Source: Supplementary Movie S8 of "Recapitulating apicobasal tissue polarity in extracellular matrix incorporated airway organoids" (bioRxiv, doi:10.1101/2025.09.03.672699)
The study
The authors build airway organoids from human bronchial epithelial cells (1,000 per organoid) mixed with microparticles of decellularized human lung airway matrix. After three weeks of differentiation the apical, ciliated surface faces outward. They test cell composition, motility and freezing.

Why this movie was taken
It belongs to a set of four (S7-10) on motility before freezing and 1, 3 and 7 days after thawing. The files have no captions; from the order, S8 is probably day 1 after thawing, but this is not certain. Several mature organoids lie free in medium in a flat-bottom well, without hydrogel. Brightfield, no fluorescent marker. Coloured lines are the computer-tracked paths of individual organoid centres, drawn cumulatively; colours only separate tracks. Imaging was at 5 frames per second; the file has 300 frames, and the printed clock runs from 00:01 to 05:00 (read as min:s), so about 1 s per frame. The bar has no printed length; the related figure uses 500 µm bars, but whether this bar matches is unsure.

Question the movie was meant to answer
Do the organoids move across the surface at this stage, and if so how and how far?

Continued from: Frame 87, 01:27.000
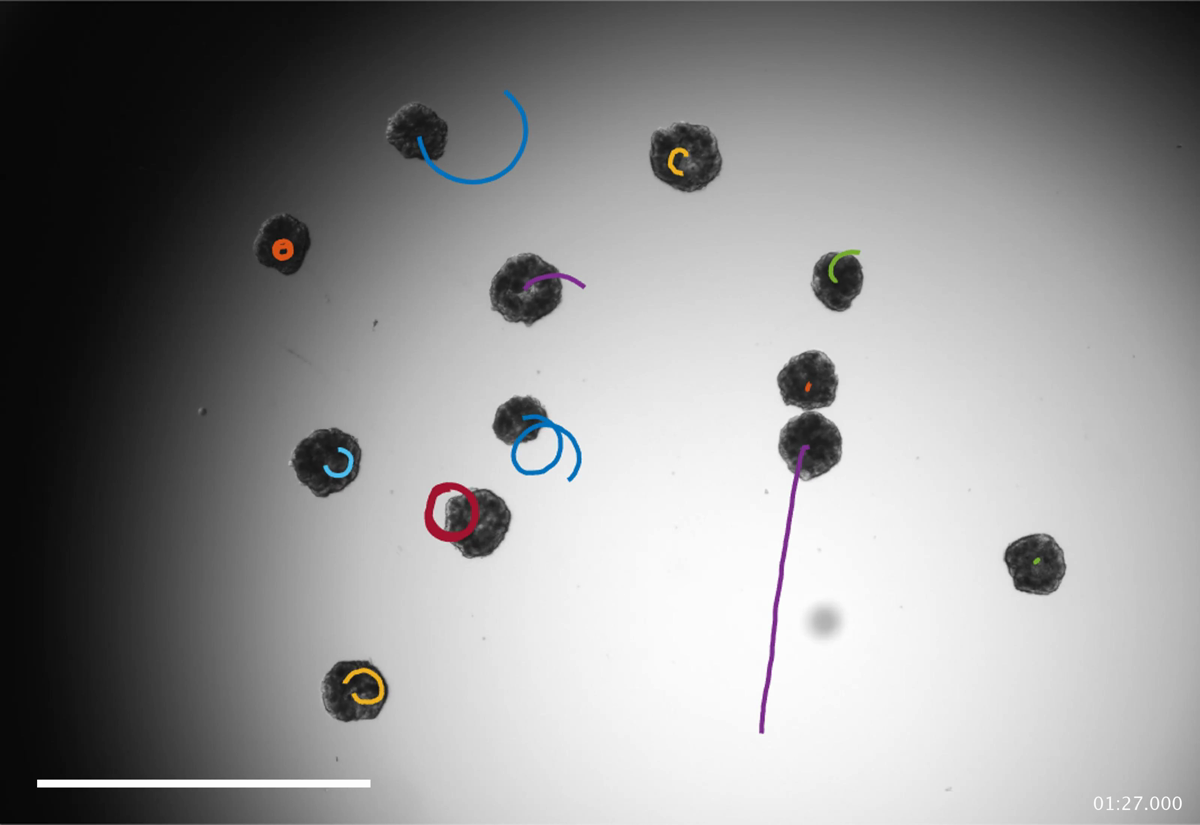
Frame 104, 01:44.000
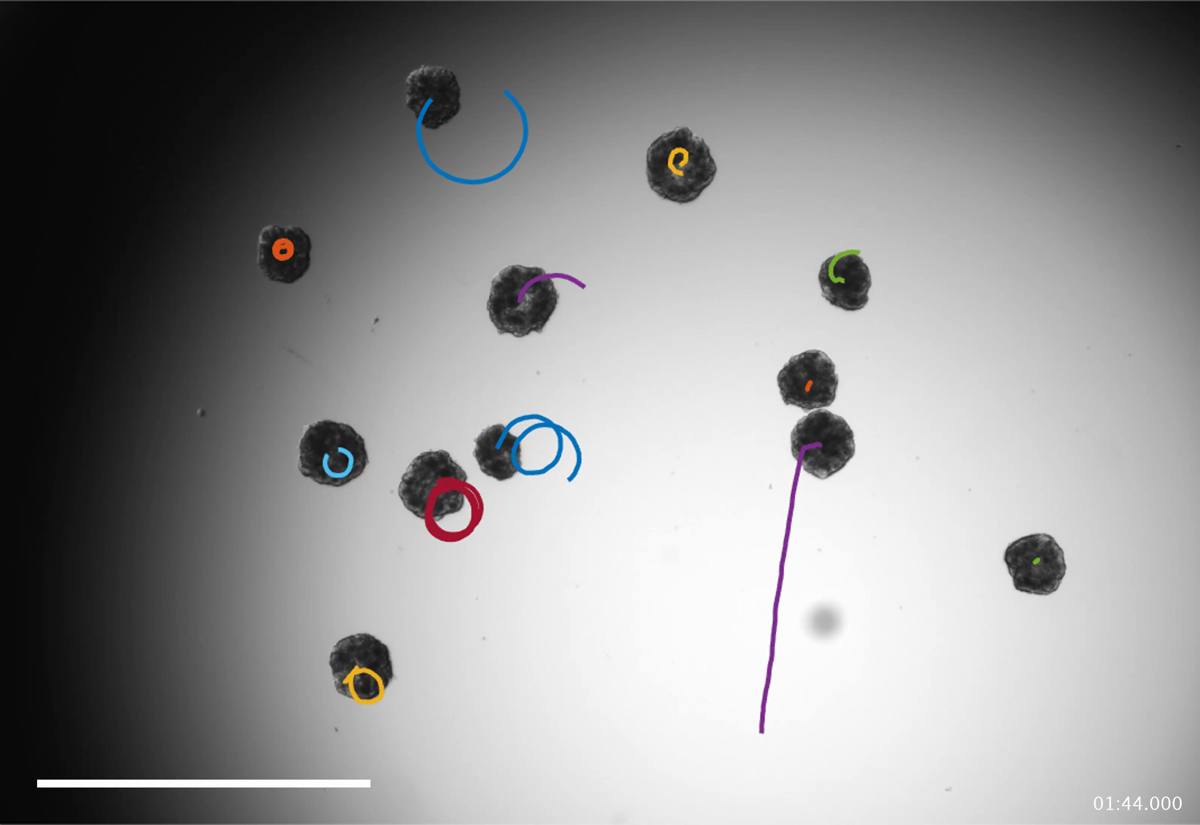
The blocked organoid is still being driven, but mainly sideways along its neighbour's rim: it gains only about a fifth of its diameter in 17 s, roughly at right angles to its old heading. Its body has turned only about 10°, so it is probably still pushing toward the neighbour, which redirects most of that thrust; a new stroke direction is possible but not needed. The neighbour hardly yields further, so it probably offers some resistance, such as floor friction, reopening a possibility I had played down.

The fastest and smallest meanwhile pass almost rim to rim for several seconds, then begin to separate without sticking. The smallest slows by nearly half and its spin eases as the other arrives, then it recovers most of its pace, still turning counterclockwise. The fastest keeps its pace through about half a lap, on a path slightly outside its earlier ring on the side facing the smallest. The effect falls mainly on the smaller tissue, as expected from contact or flow driven by a stronger neighbour.

Slower organoids show equally persistent steering: one near the dark corner has traced about three-quarters of a wide clockwise circle, and the lowest has closed a clockwise loop smaller than its own body. Slow travel therefore need not mean disordered beating.

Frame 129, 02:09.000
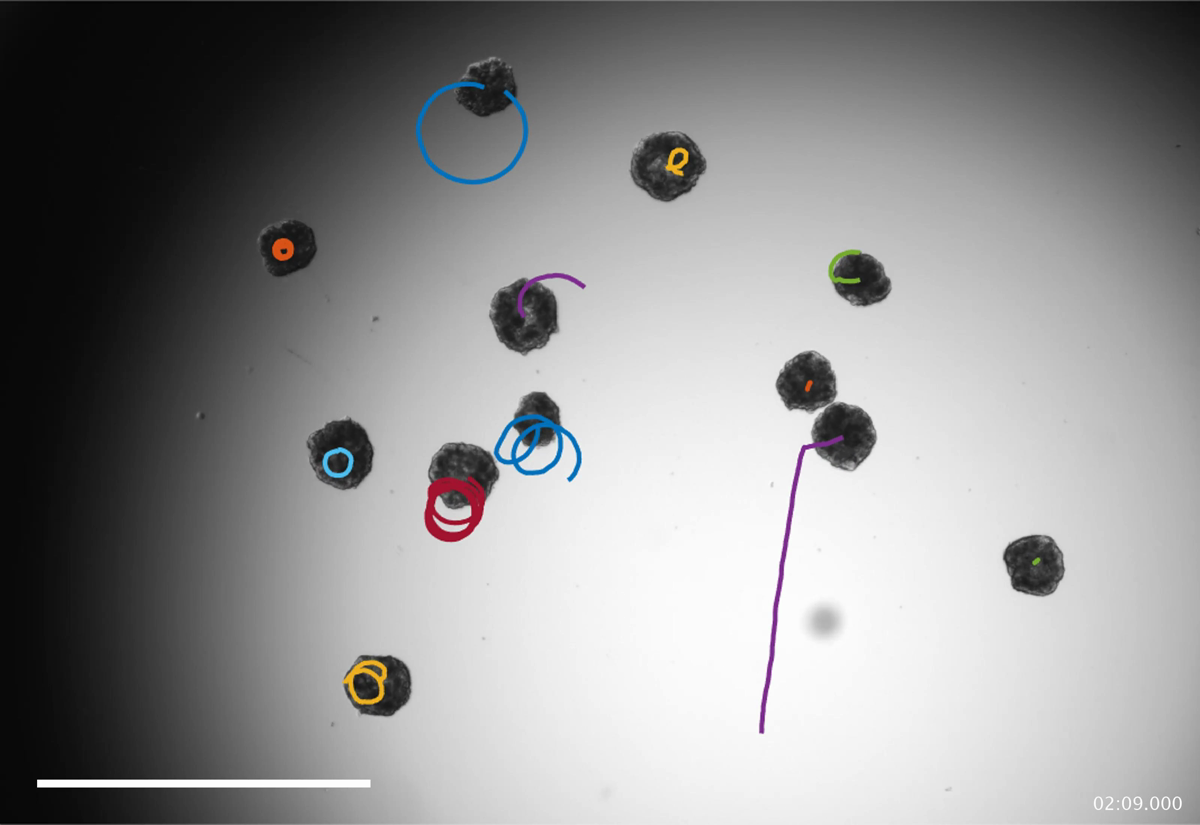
A large organoid left of the close pair stops dead at about 02:06. Until then it had spun clockwise at about 3° per second; now it neither turns nor travels, with nothing touching it from the side. All its cilia could have halted together, but a temporary hold, such as a mucus or floor attachment, is a simpler guess for so complete a stop.

The fastest organoid completes over three-quarters of a lap, but its far side now falls inside the earlier ring, so the orbit has shifted toward the smallest organoid without obviously changing size. That fits a sideways nudge during the close pass better than altered ciliary beating. The smallest covers nearly one and a half diameters and turns about 200°, starting with a tight hook in which its heading catches up with its steadily rotating body. The two stay within about half a diameter but are not in step, since the fastest turns by nearly half as much again.

The blocked organoid moves another third of its diameter around its neighbour's rim, still in or near contact. Its body turns by nearly as much as it travels round the neighbour, so it keeps roughly the same face pressed inward rather than sliding past it. The wide clockwise circle near the dark corner is almost closed, showing steering that persists for about two minutes.

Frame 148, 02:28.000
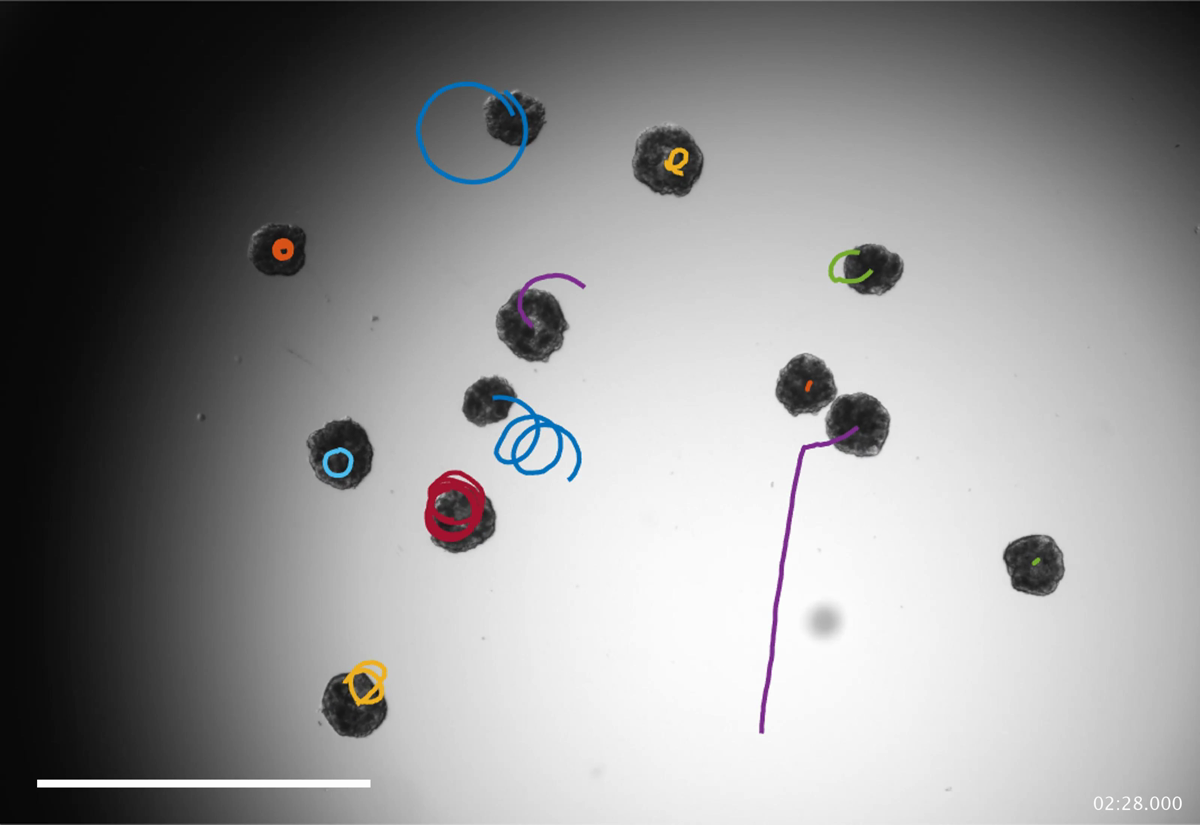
The smallest organoid is back on its free arc as the fastest moves off, which suggests that its own thrust and torque have held steady. It travels about one diameter, at first heading out of its old loop and then bending counterclockwise by about 100°, its body rotating some 125° at its usual 6° to 7° per second. It slows near the end. Away from its neighbour it turns much as it did at the start, so the tighter bends near the fastest organoid are probably imposed on it.

The fastest completes about three-fifths of a lap at its usual pace. Its orbit stays displaced, as expected if the close pass shifted its position but left its beating pattern intact.

The stalled organoid left of this pair stays completely still, without rotation, for the whole 19 s. The lowest, with nothing nearby, leaves its tight loop and covers half a diameter on a straighter path: its spin has roughly halved from its faster spells, so its torque has probably fallen relative to thrust. The blocked organoid gains another quarter-diameter around its neighbour, turning as it goes so that the same face stays inward; its steering is set by the contact as well as by its cilia. The one near the dark corner closes its wide clockwise circle and begins retracing it, after a lap of a little over two minutes.

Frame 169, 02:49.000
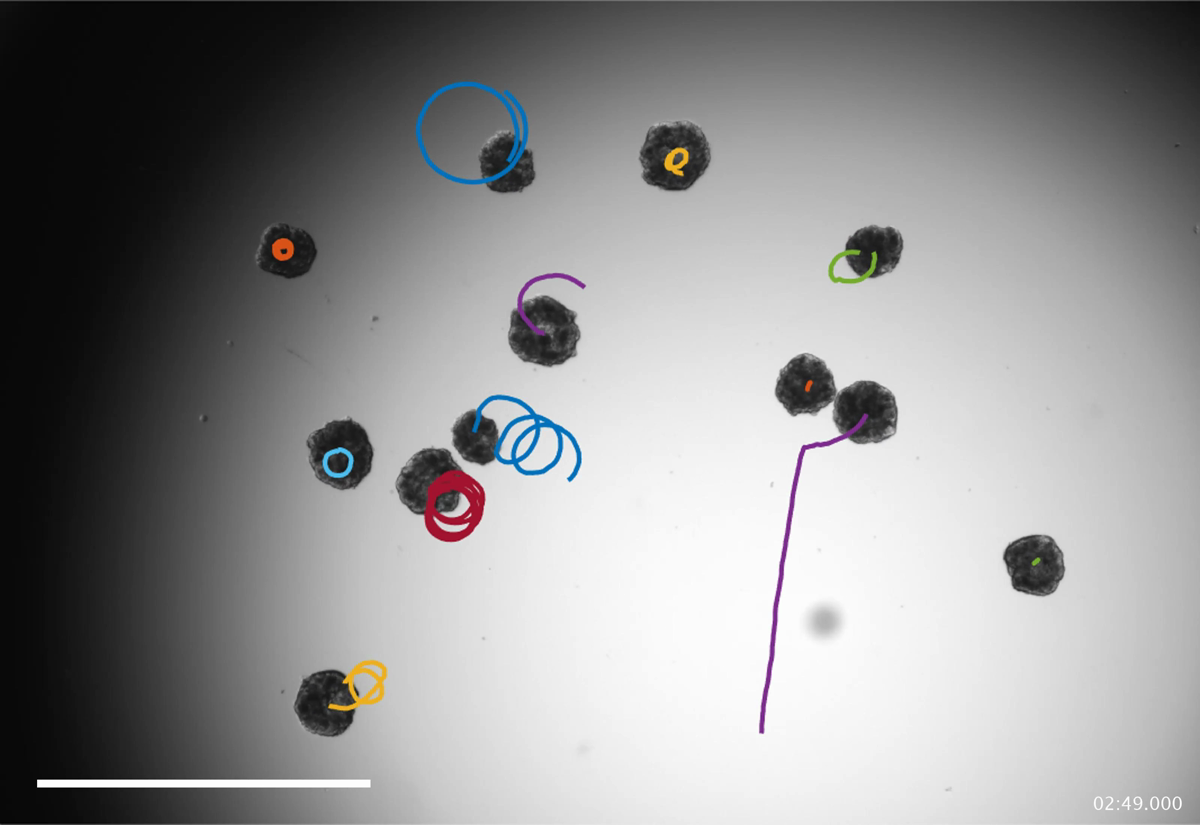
The smallest organoid runs into its faster neighbour's path and yields more. As the fastest sweeps across in front of it, nearly rim to rim, the smallest slows to about a third of its free pace and its spin falls to about a third too. It then regains speed as the fastest departs, covering nearly 0.8 diameter overall. The fastest slows by only about a fifth through three-fifths of a lap. The stronger or larger tissue probably dominates through contact or squeezed fluid, so the smallest's varying path need not come from changes in its own cilia.

The organoid left of them remains completely stalled, now for about 40 s. The close pair's repeated passes do not free it or even rock it, so whatever holds it exceeds the flow they produce there.

The lowest continues on its wide clockwise arc at a low spin rate, about 2° per second. The blocked organoid moves another quarter-diameter around its unmoved neighbour. Its path now points close to its original heading, but its body has turned about 50° since impact, so this is not simply the old thrust reasserting itself; the same face still presses inward. The one near the dark corner continues its second clockwise lap slightly inside the first.

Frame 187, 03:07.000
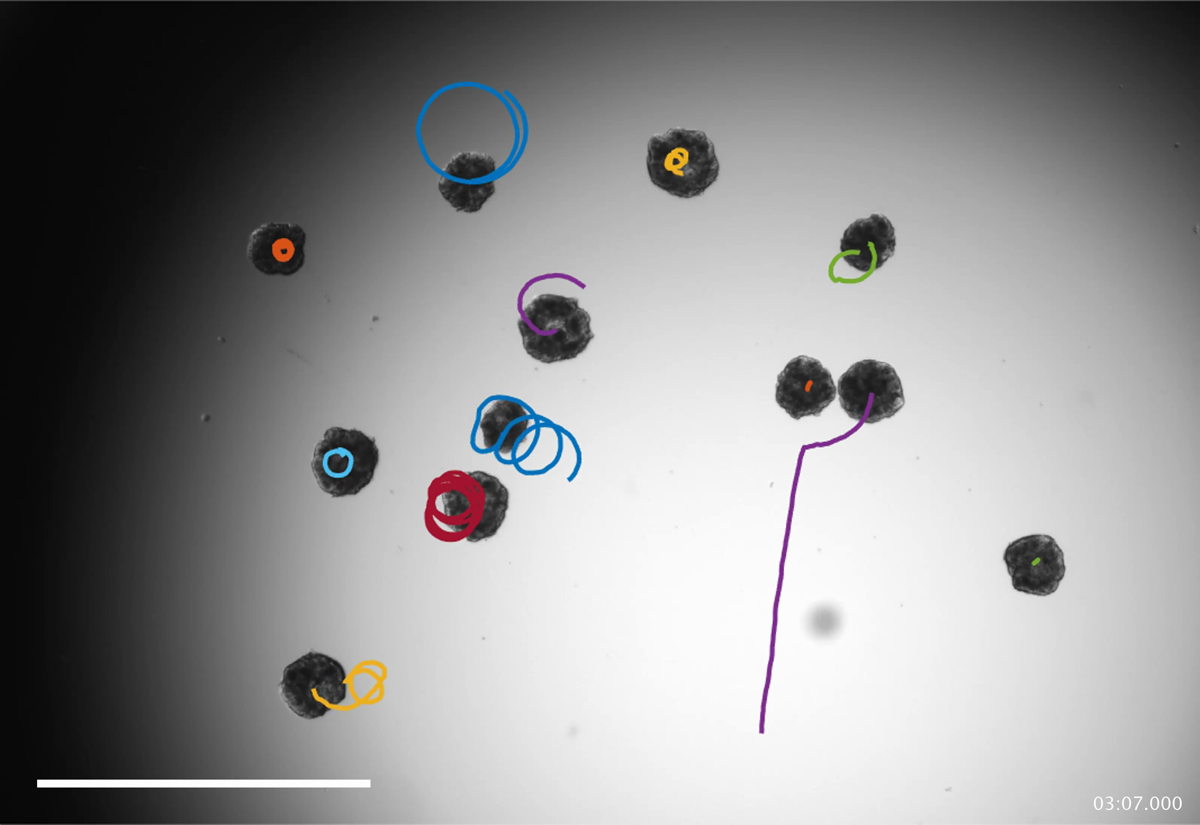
The stalled organoid left of the close pair restarts abruptly at about 02:51, after roughly 45 s of complete stillness, and spins clockwise again at nearly its former rate. So sudden a recovery to the old pattern suggests that its cilia stayed competent and that a hold, perhaps mucus or contact with the floor, was released, though a reversible halt in beating cannot be excluded.

The blocked organoid has worked round to its neighbour's flank. It gains about a third of its diameter in 18 s, faster than in the last interval, but its body turns about as much as it travels around the rim and the gap does not widen. It is therefore revolving around the neighbour with nearly the same face inward, not breaking past it, and still travels well below its earlier free speed.

The smallest organoid hooks tightly again just after the close pass, nearly reversing its heading counterclockwise over about one diameter. The heading turns faster than the body, so the hook probably restores the normal angle between them after the disturbance. The fastest covers about half a lap alongside it, and both swing through similar headings together, which could be coupling through flow or coincidence.

The organoid near the dark corner rejoins its first ring. The lowest keeps to its wider clockwise arc, and the one at the far right stays fixed.

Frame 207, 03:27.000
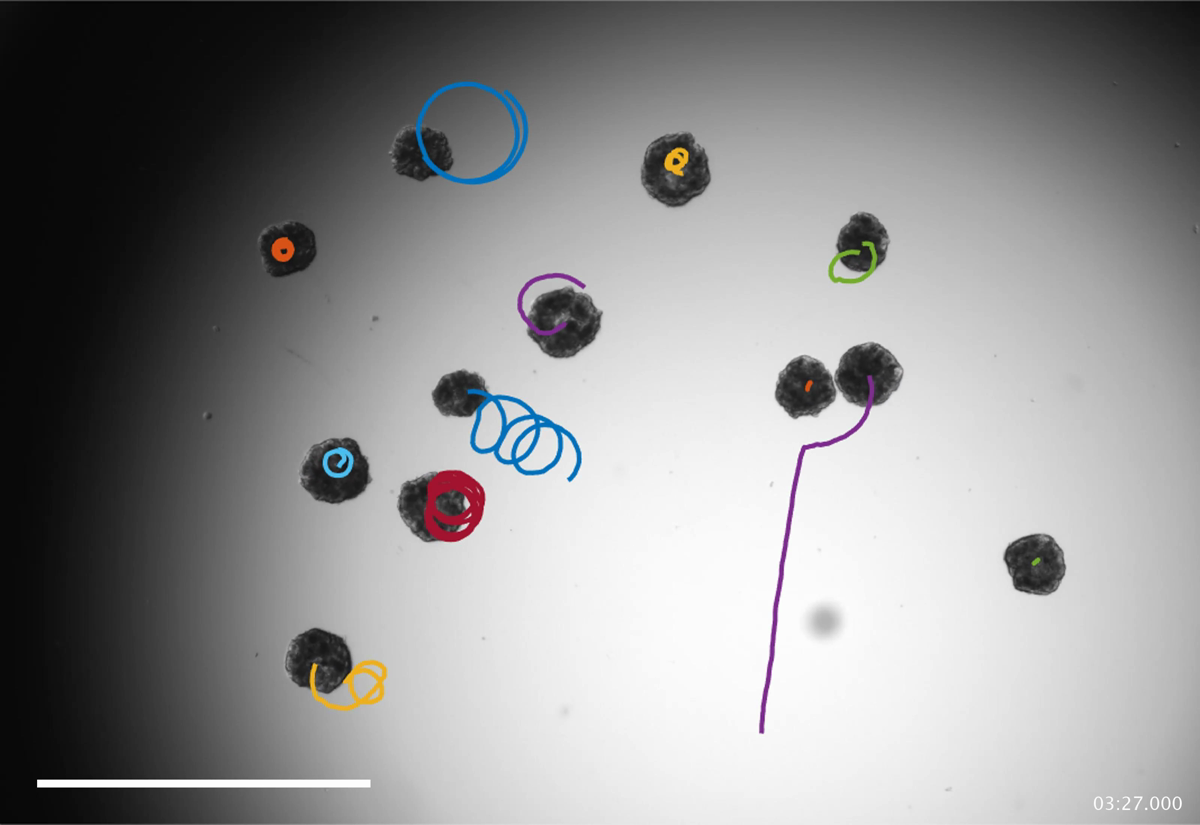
The smallest organoid returns to its free arc without stalling, so its thrust and torque again look steady once it is clear of the closest approaches. It covers about 1.3 diameters in 20 s and bends counterclockwise by nearly 120°, its body turning by the same amount at about 6° per second. Radius and pace match its opening arc, and the path carries it beyond its old loops. The fastest sweeps beneath it early on at a distance of under half a diameter, then turns through about two-thirds of a lap and ends on a clearly different heading. Their apparent step has therefore slipped, so any coupling through flow is weak or brief, and similar natural periods explain the earlier matching at least as well.

The blocked organoid gains about a quarter-diameter, still nearly touching its unmoved neighbour, and its path now curves slightly past its original heading as its body turns about 25°. With the same face pressed inward, its thrust has probably turned with the body along the rim.

The organoid left of the close pair keeps spinning clockwise at its former rate, so the long stall left no visible deficit. The one near the dark corner retraces its ring at its usual pace, and the lowest continues its wide clockwise arc, so their force patterns hold.

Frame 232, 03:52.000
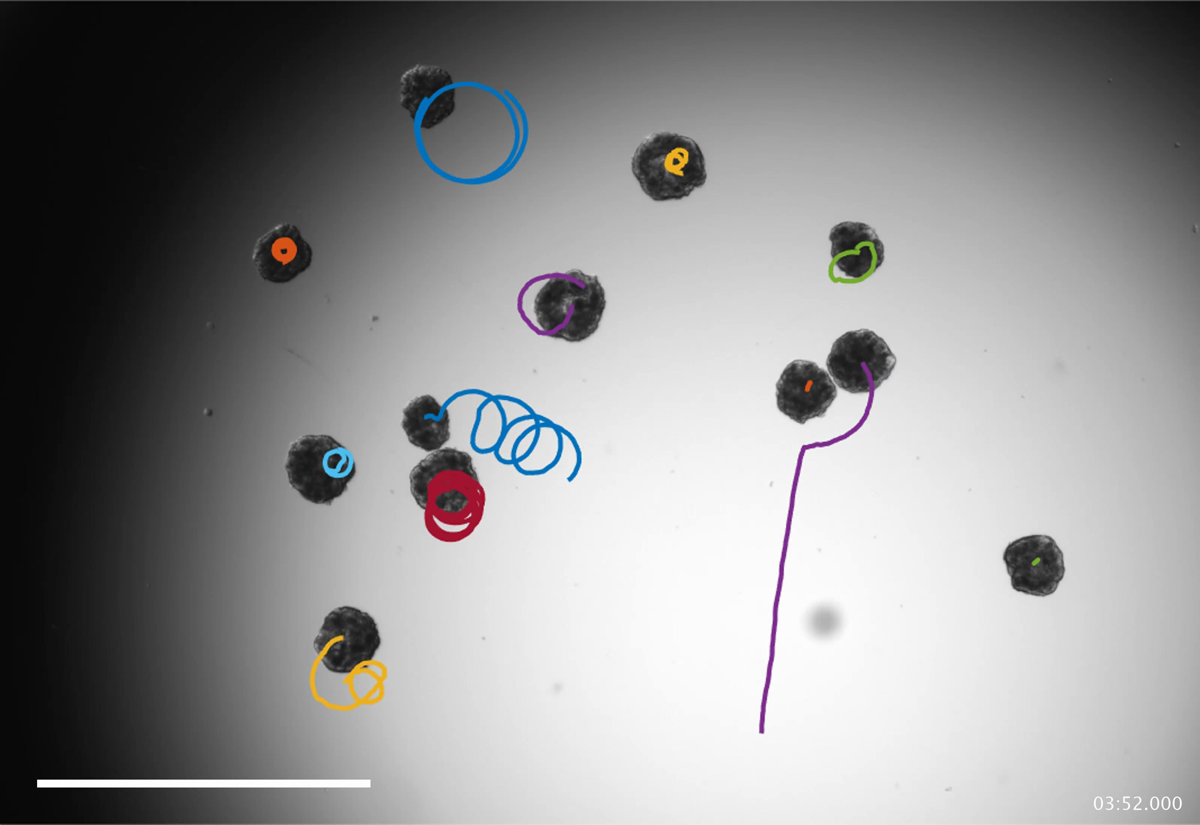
The fastest organoid again overrides the smallest one's steering, this time by deflecting it. The smallest first curves counterclockwise toward its neighbour's loop, slowing to about two-fifths of its pace. As the fastest sweeps across rim to rim, or very nearly, the smallest one's path is turned briefly clockwise, against its lasting bias, and it is shunted sideways before it picks up speed. Its body also stops rotating and begins to turn slightly backward. A reversal timed to the pass is better explained by contact or squeezed fluid than by its own cilia. The fastest covers about three-quarters of a lap but pays for the encounter too, slowing by about a quarter and spinning less quickly, so the push is shared even if unequal.

The blocked organoid gains about a quarter of its diameter, and its heading bends further round its barely moving neighbour. Steady thrust in one fixed direction should have carried it off the rim by now. Its body has instead turned by about 100° since the collision, keeping nearly the same face inward and its thrust trapped against the contact.

The organoid near the dark corner and the lowest one keep their clockwise paths, so their force patterns persist; the lowest is now spinning and travelling faster again.

